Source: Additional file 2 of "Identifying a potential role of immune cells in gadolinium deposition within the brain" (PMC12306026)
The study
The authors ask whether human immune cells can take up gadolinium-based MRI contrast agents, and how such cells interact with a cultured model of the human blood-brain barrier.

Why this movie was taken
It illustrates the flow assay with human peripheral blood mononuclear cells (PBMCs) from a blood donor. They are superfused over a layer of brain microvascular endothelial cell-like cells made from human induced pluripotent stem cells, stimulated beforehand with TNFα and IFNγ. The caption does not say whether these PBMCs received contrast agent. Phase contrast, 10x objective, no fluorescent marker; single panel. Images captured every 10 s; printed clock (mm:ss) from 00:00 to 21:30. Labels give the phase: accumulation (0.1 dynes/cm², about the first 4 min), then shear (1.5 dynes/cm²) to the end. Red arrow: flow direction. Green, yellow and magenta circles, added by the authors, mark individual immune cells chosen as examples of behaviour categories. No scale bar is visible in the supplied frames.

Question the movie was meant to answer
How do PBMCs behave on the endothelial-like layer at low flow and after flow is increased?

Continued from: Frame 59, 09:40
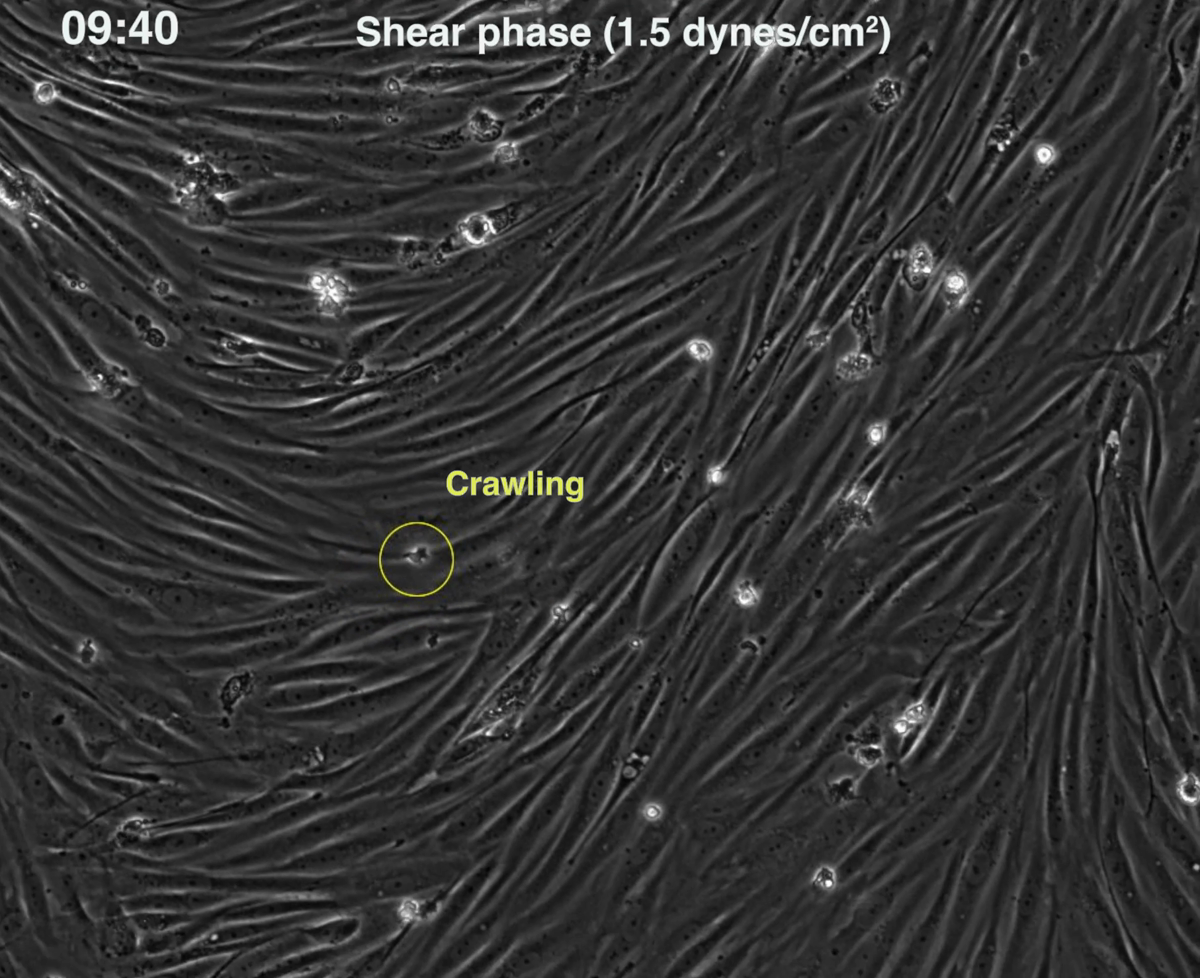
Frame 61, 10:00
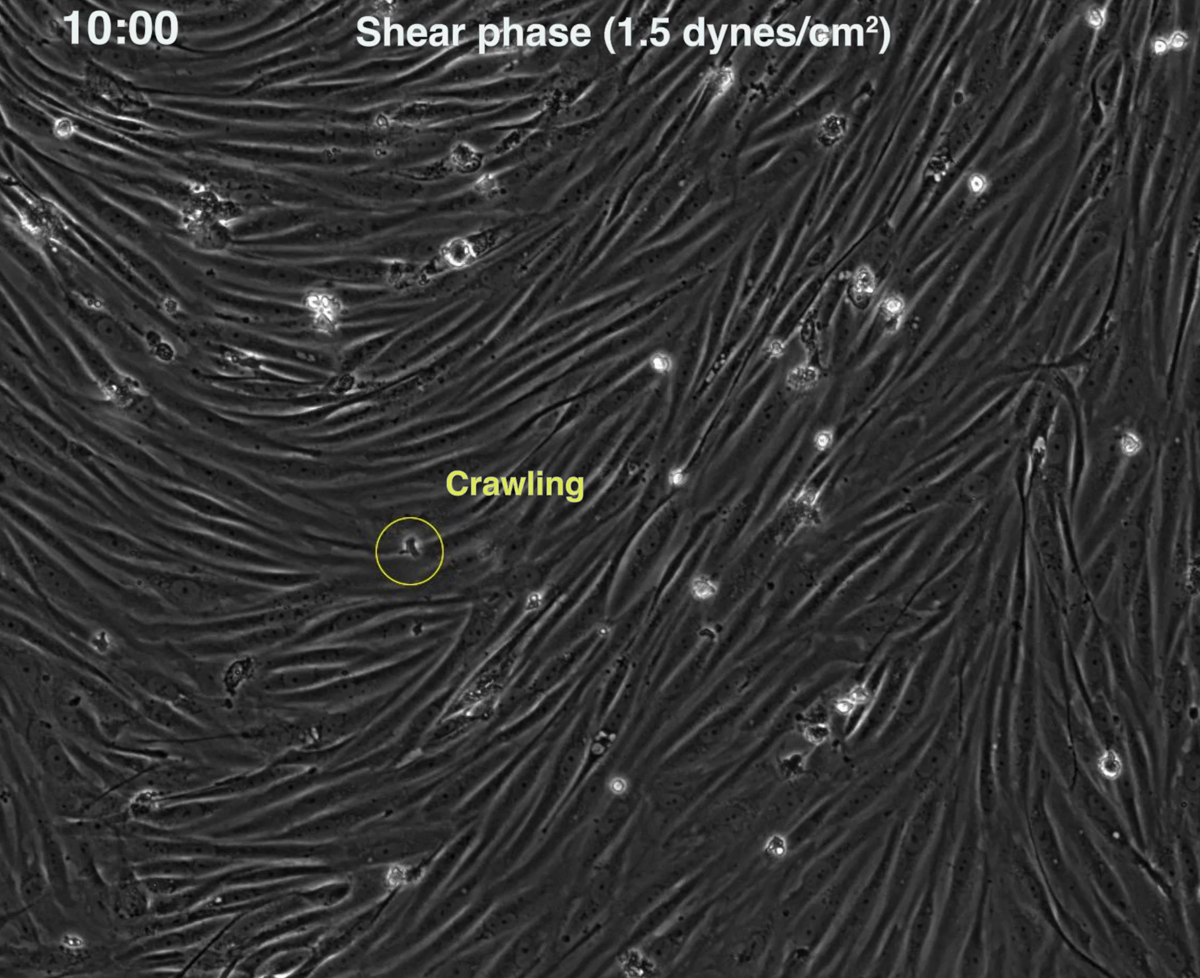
The circled PBMC keeps crawling and turns slightly as it goes. Relative to the surrounding endothelial borders it shifts again by about half a cell length in 20 s, the same pace as before, now partly across the flow as well as upstream. Its thin sideways point is gone by 09:50, and by 10:00 it stands more across the local endothelial grain. It has probably retracted one protrusion and extended another in a new direction while keeping enough integrin bonds to resist the drag.

The ragged central cell keeps its place but becomes slightly broader and less bright, strengthening the idea that it is spreading. The irregular strand cell turns rounder and brighter again and edges slightly along the strand, so its adhesion may still be cycling.

The strand-tip cell, the double body in the lower upstream layer and the lower central cell hold. No held PBMC detaches or visibly crosses; bright cells at the margins are only newly exposed by the widening view.

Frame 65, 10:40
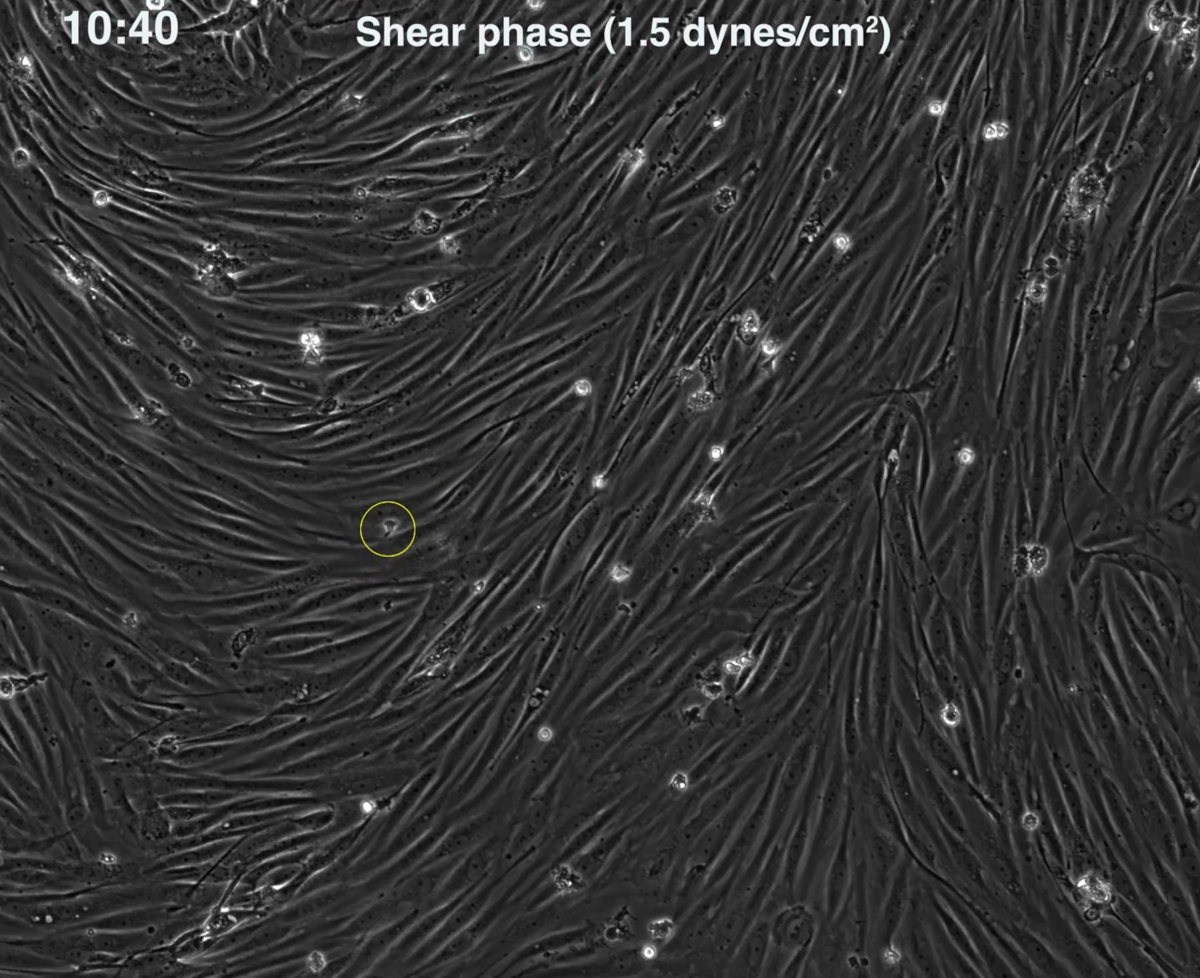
The circled PBMC keeps crawling upstream, a little more slowly. Measured against the nearest dark body and the surrounding endothelial borders, it moves by roughly two-thirds of a cell length in 40 s, compared with about half a length in each earlier 20 s. Its upright outline becomes smaller and wedge- or comma-shaped by 10:40. Slowing with reshaping fits actin protrusions being extended and withdrawn before one becomes the leading edge, while integrin bonds probably turn over beneath.

Other attached PBMCs change shape more than position. The irregular strand cell loses its bright, round outline and stays dim and ragged beside a granular body, so it has probably flattened again. A round cell in the upstream layer does the opposite, going from textured to smoother and more compact in place. The pair that has slid down to the upper granular body now shows a bright lobe with a dark, ragged partner beneath, so its two cells differ in how far they have spread.

The strand-tip, central and lower central cells hold, with no detachment or crossing of the layer.

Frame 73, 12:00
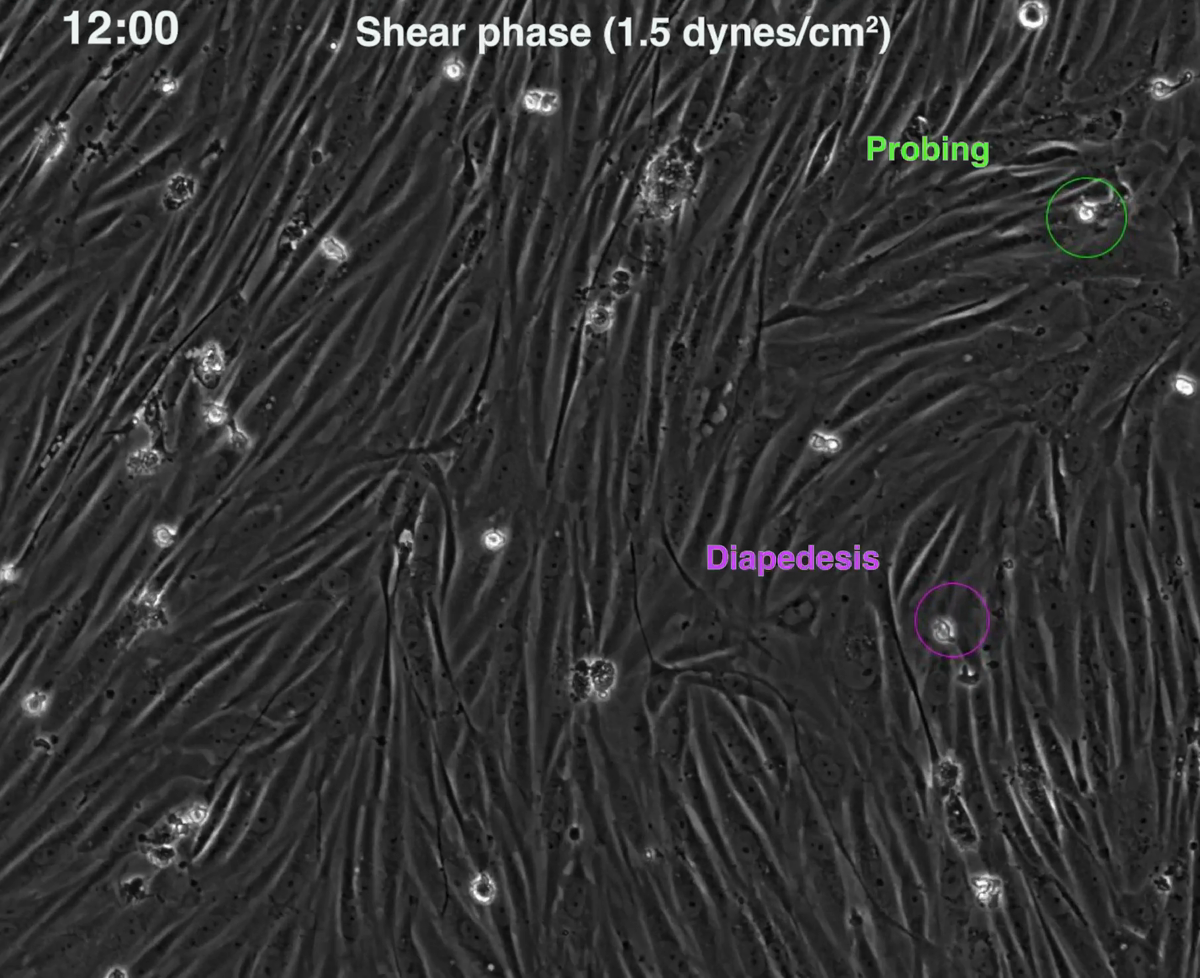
One long-held PBMC lets go: the round cell in the lower central layer, in place since 02:40, is about two diameters downstream at 10:50, about two more at 11:00, and gone at 11:10. It never spread, so its bonds were probably few enough to fail under sustained drag, first as rolling or slow tethered motion.

The view then moves to the upstream part of the layer, where two attached PBMCs are singled out. The one labelled "Probing" stays compact and very bright from 11:20 to 12:00, beside a curved process that could be its own or a neighbour's. The one labelled "Diapedesis" keeps roughly its place and looks duller and ring-like, probably partly spread, while a dark, angular PBMC touching it starts to move off. Both labels run ahead of the evidence: a cell slipping beneath the endothelium should lose its bright rim and darken in stages.

The upstream touching pair and several single cells hold. A round PBMC near a dark granular body becomes oblong, and another farther upstream becomes two-lobed, consistent with actin-driven polarisation. The crawling cell pauses until 11:20, moves on, and leaves the view after 11:40.

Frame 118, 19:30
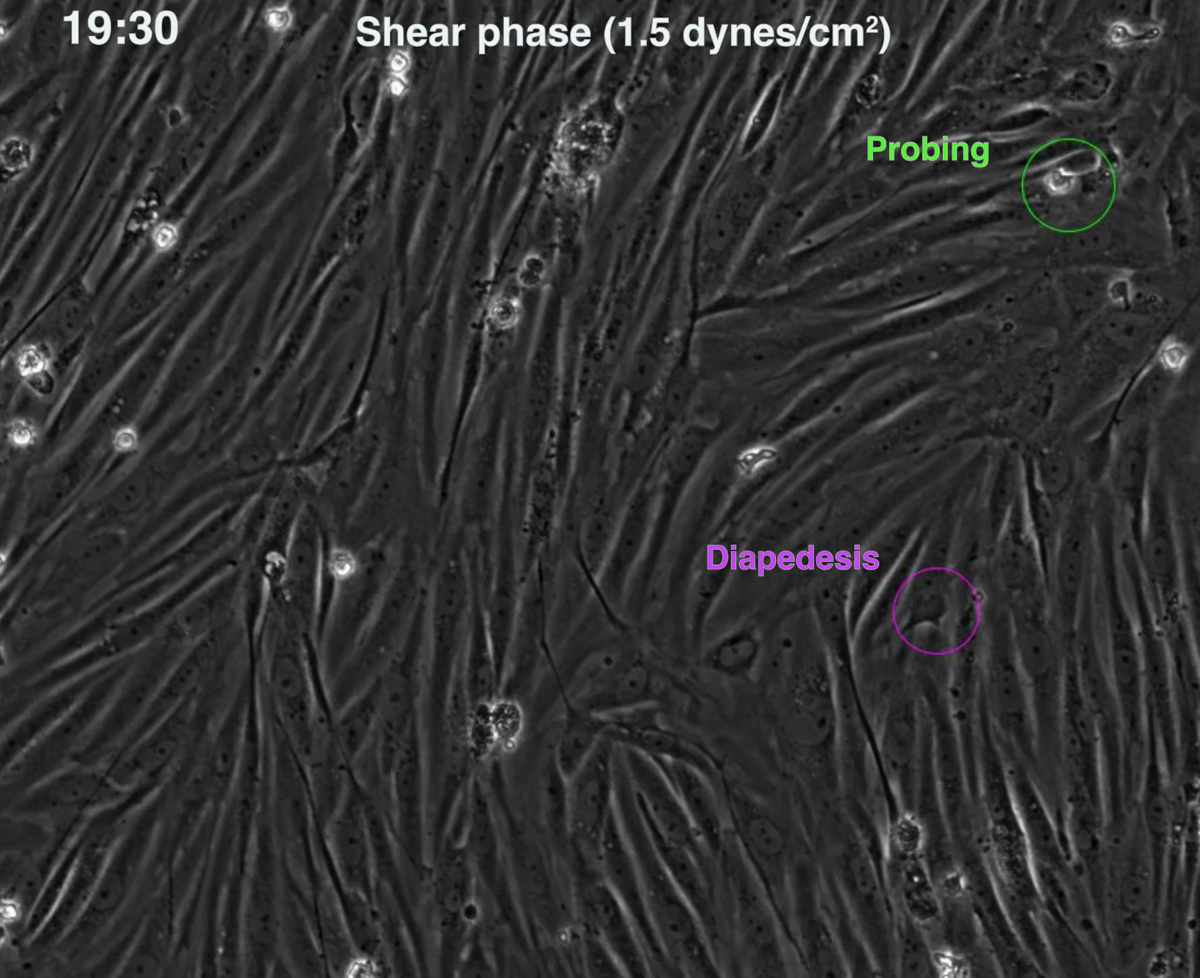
The PBMC labelled "Diapedesis" now shows the staged darkening expected of a cell slipping beneath the endothelial-like layer. It is compact and bright until about 14:20, shrinks to a small bright spot beside a growing dark area by 15:40, and has no bright part from 16:00–16:10. The loss takes under two minutes, probably as actin-driven protrusions draw the cell body through a gap. The broad, flat, dark body with a thin edge then shifts about two cell diameters along the endothelial grain, partly upstream, by 19:30. Continued movement suggests a living cell migrating under the layer; extreme flattening on top could look similar, and the route through or between cells cannot be resolved.

The "Probing" cell stays round and bright until about 17:30, then flattens in place from about 18:00 and is duller and textured at 19:30, with no comparable darkening.

Two dark, irregular PBMCs crawl several cell lengths: the neighbour of the darkened cell, along the grain, and one that separates at about 15:30 from a bright cell at the upstream edge. The layer shows no visible gap.

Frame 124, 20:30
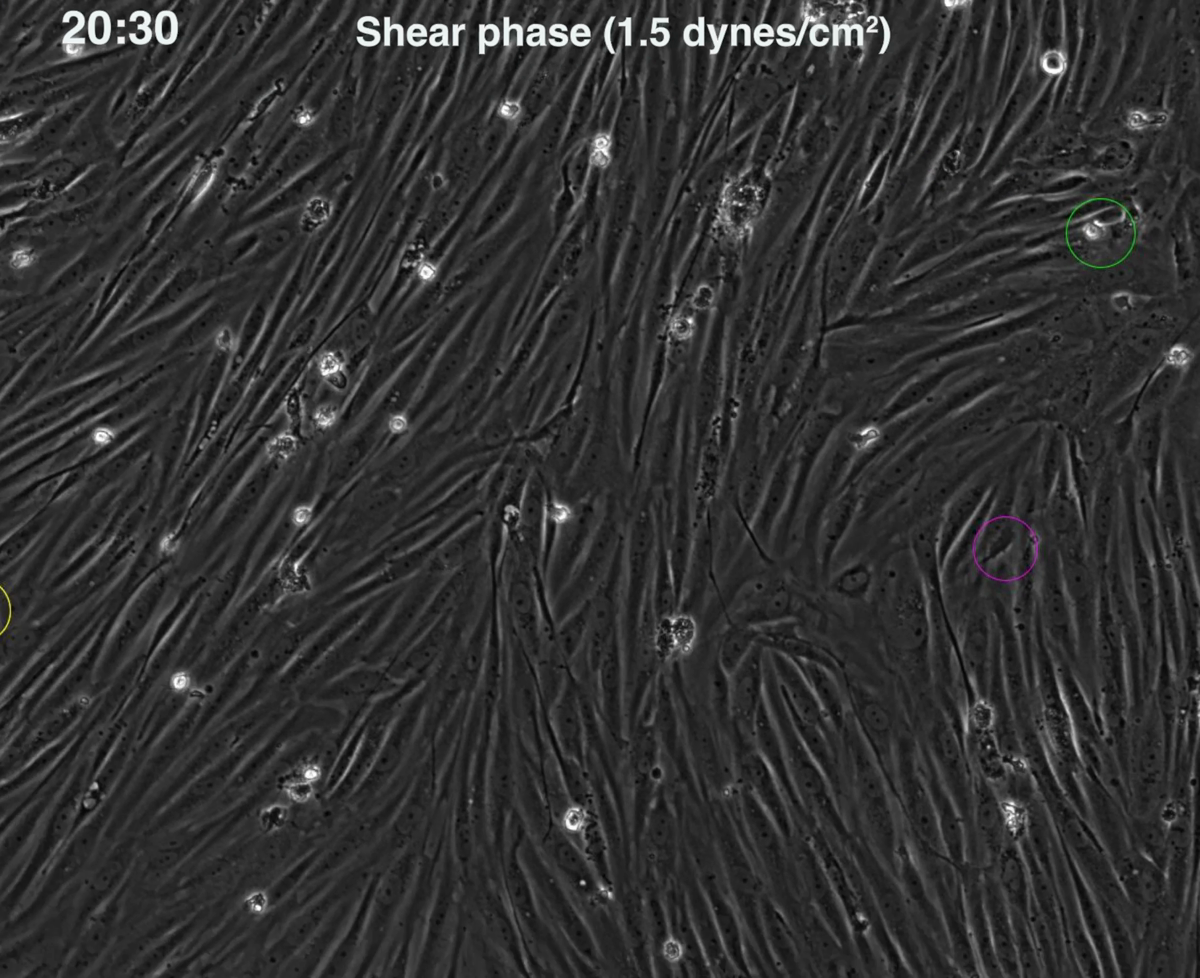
The attached PBMCs hold their ground through another minute of shear. Once the widening view is allowed for, most bright cells, including the touching pair and those beside granular bodies, keep their places among the endothelial-like cells. They are therefore firmly anchored, probably by integrins, and are neither rolling nor obviously crawling. The dark, irregular PBMC near the "Probing" cell stays flattened and edges closer to it.

The "Diapedesis" cell does not regain a bright rim. Its dark area narrows from a broad patch into a wedge with one straight oblique edge along the local endothelial grain, as if the cell were still changing shape beneath or within the layer. Lower magnification could exaggerate this, and extreme flattening on top is not excluded.

The "Probing" cell stays in place and brightens somewhat, but it does not return to the smooth round form it had before 18:00. It therefore still looks partly spread, reshaping where it sits without starting to cross. A two-lobed PBMC between the labelled cells draws in at about 20:00 and is elongated again by 20:30, so single cells keep extending and retracting without leaving.

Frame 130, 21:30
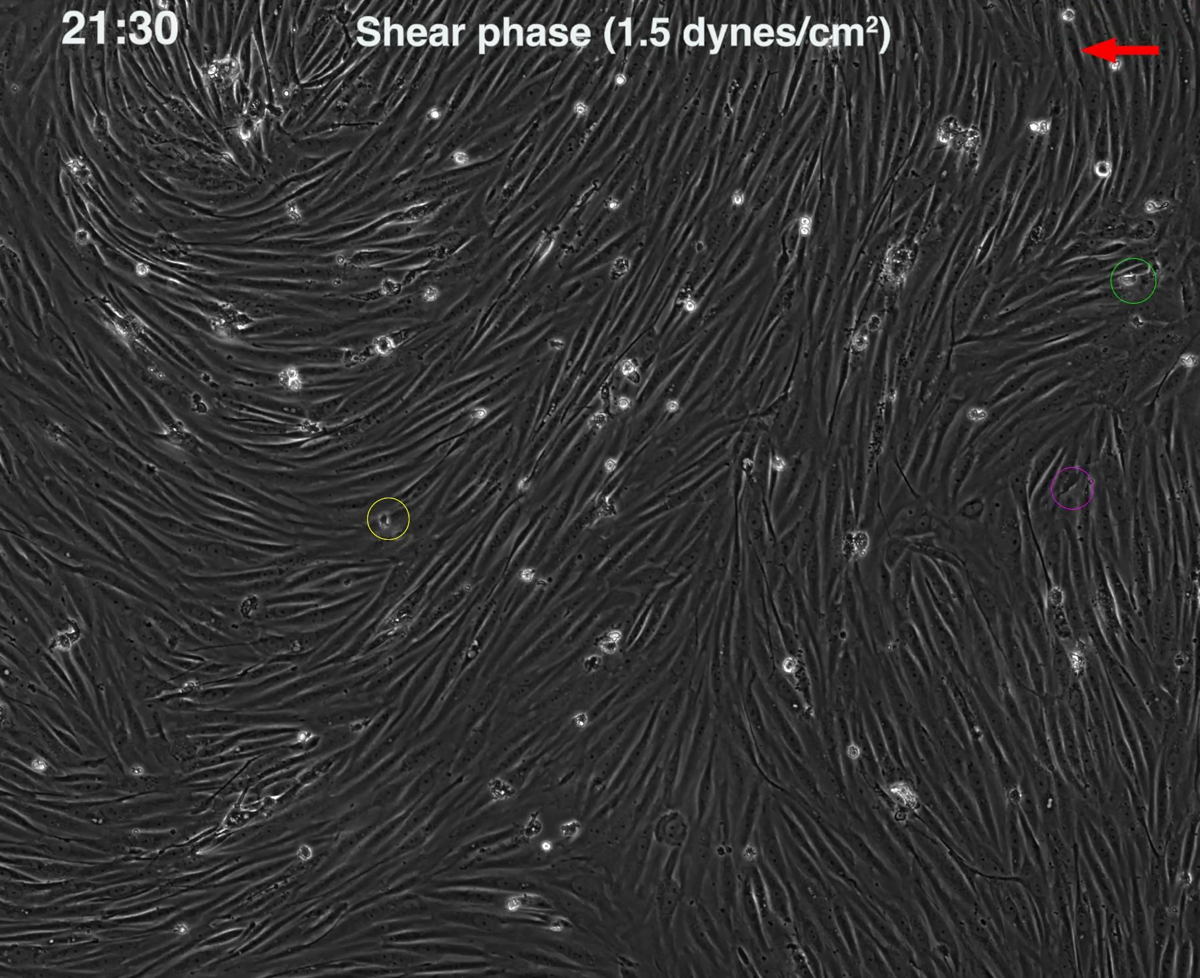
The inflamed endothelial-like layer, now seen in full again as the view widens, carries a sparse, firmly held set of PBMCs at different stages after arrest. The "Crawling" cell reappears at 20:40 still attached, small and irregular, nearly three cell diameters upstream of where it left the view. Against endothelial borders, it then shifts by about one cell length by 21:30, mostly downstream. The pace is similar to its earlier one, so crawling continues under shear with changes of direction, and integrin bonds probably turn over beneath it.

The "Probing" and "Diapedesis" cells stay where they were a minute ago. The first is duller and flatter beside its process, but has not darkened or crossed. The second never regains a bright rim; its dark wedge with one oblique edge remains visible, which supports passage beneath the layer. The touching pair and most single PBMCs also hold, with no clear detachment.

Arrest has therefore led to different outcomes, perhaps reflecting cell type or local endothelial signals. The layer remains confluent, with its swirling domains and no visible realignment to flow.

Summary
The movie models leukocyte recruitment: inflamed endothelial-like cells offer adhesion sites, PBMCs touch down under weak flow, and stronger shear tests their bonds. The molecules are unseen; integrins binding ICAM-1 and VCAM-1 are likely from other brain endothelia. PBMCs arrived from about 00:50. Most only passed over; lasting captures began at 01:10 and grew to about thirteen in the central region by 04:00. Loose cells thinned from 03:20 and were gone by about 05:10. Of those thirteen, one vanished by 05:10 and one let go at 10:50. The circled cell landed at 03:10, flattened at 04:00–04:30, crawled downstream from about 05:10, turned, and was upstream of its start by the end at 25:00. Another lost its bright body between 14:20 and 16:10, consistent with diapedesis. The "Probing" cell stayed in place, round until about 17:30 and flatter afterwards. The layer stayed confluent.

Two labels need care. The same recording also appears as Additional file 3, captioned CD4+ T cells, with shear starting at 05:00 rather than 04:00. Cell identity and the moment of the flow change are therefore uncertain.

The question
At low flow, most PBMCs make brief contact or drift past, and a few arrest; most of these stay round, but one spreads and rounds up again (01:10–04:20). Loose cells disappear by 05:10, but they decline before either labelled shear onset, so falling delivery as well as drag may clear them. Under sustained flow nearly all held cells stay, and they remain anchored, reshape, crawl, or apparently cross. The movie answers partly. Arrest, resistance to shear and crawling are clear; 02:50, 04:30 and 10:00 show the sequence. Diapedesis is supported by darkening that never reverses, but phase contrast cannot exclude extreme flattening. Ten-second sampling misses rolling, changing views prevent reliable proportions, and there is no unstimulated control. Contrast-agent effects are not addressed.

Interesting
1. The crawling cell first goes about two diameters downstream, then turns and is about two and a half upstream of its 04:30 position at 21:30 and four at 25:00. A second cell climbs its strand partly upstream. This suggests active migration against flow; elsewhere, T cells crawl upstream on ICAM-1 but downstream on VCAM-1 alone (PMC6527389). The net shift is fairly certain, but few cells were followed and one stretch is unseen. Track many typed cells, reverse the flow, and block LFA-1 or α4 integrin.

2. Some PBMCs spread and round up again without leaving: a central cell flattens from 02:50 and is compact by 04:20, and a two-lobed cell draws in and re-extends around 20:00. Spreading may be repeated testing of the surface rather than commitment to crossing. I am moderately sure for the first. Image membrane and F-actin in three dimensions while blocking chemokine receptors.

3. After darkening, the "Diapedesis" cell kept moving, about two cell diameters along the endothelial grain by 19:30 and about three by 25:00, partly upstream. It may be migrating beneath the layer, guided by endothelial cell shape, or creeping on top in a very flat form. My confidence is moderate for the movement and low for the depth. Label PBMCs and junctions, take confocal stacks, and compare paths with different matrix beneath the layer.

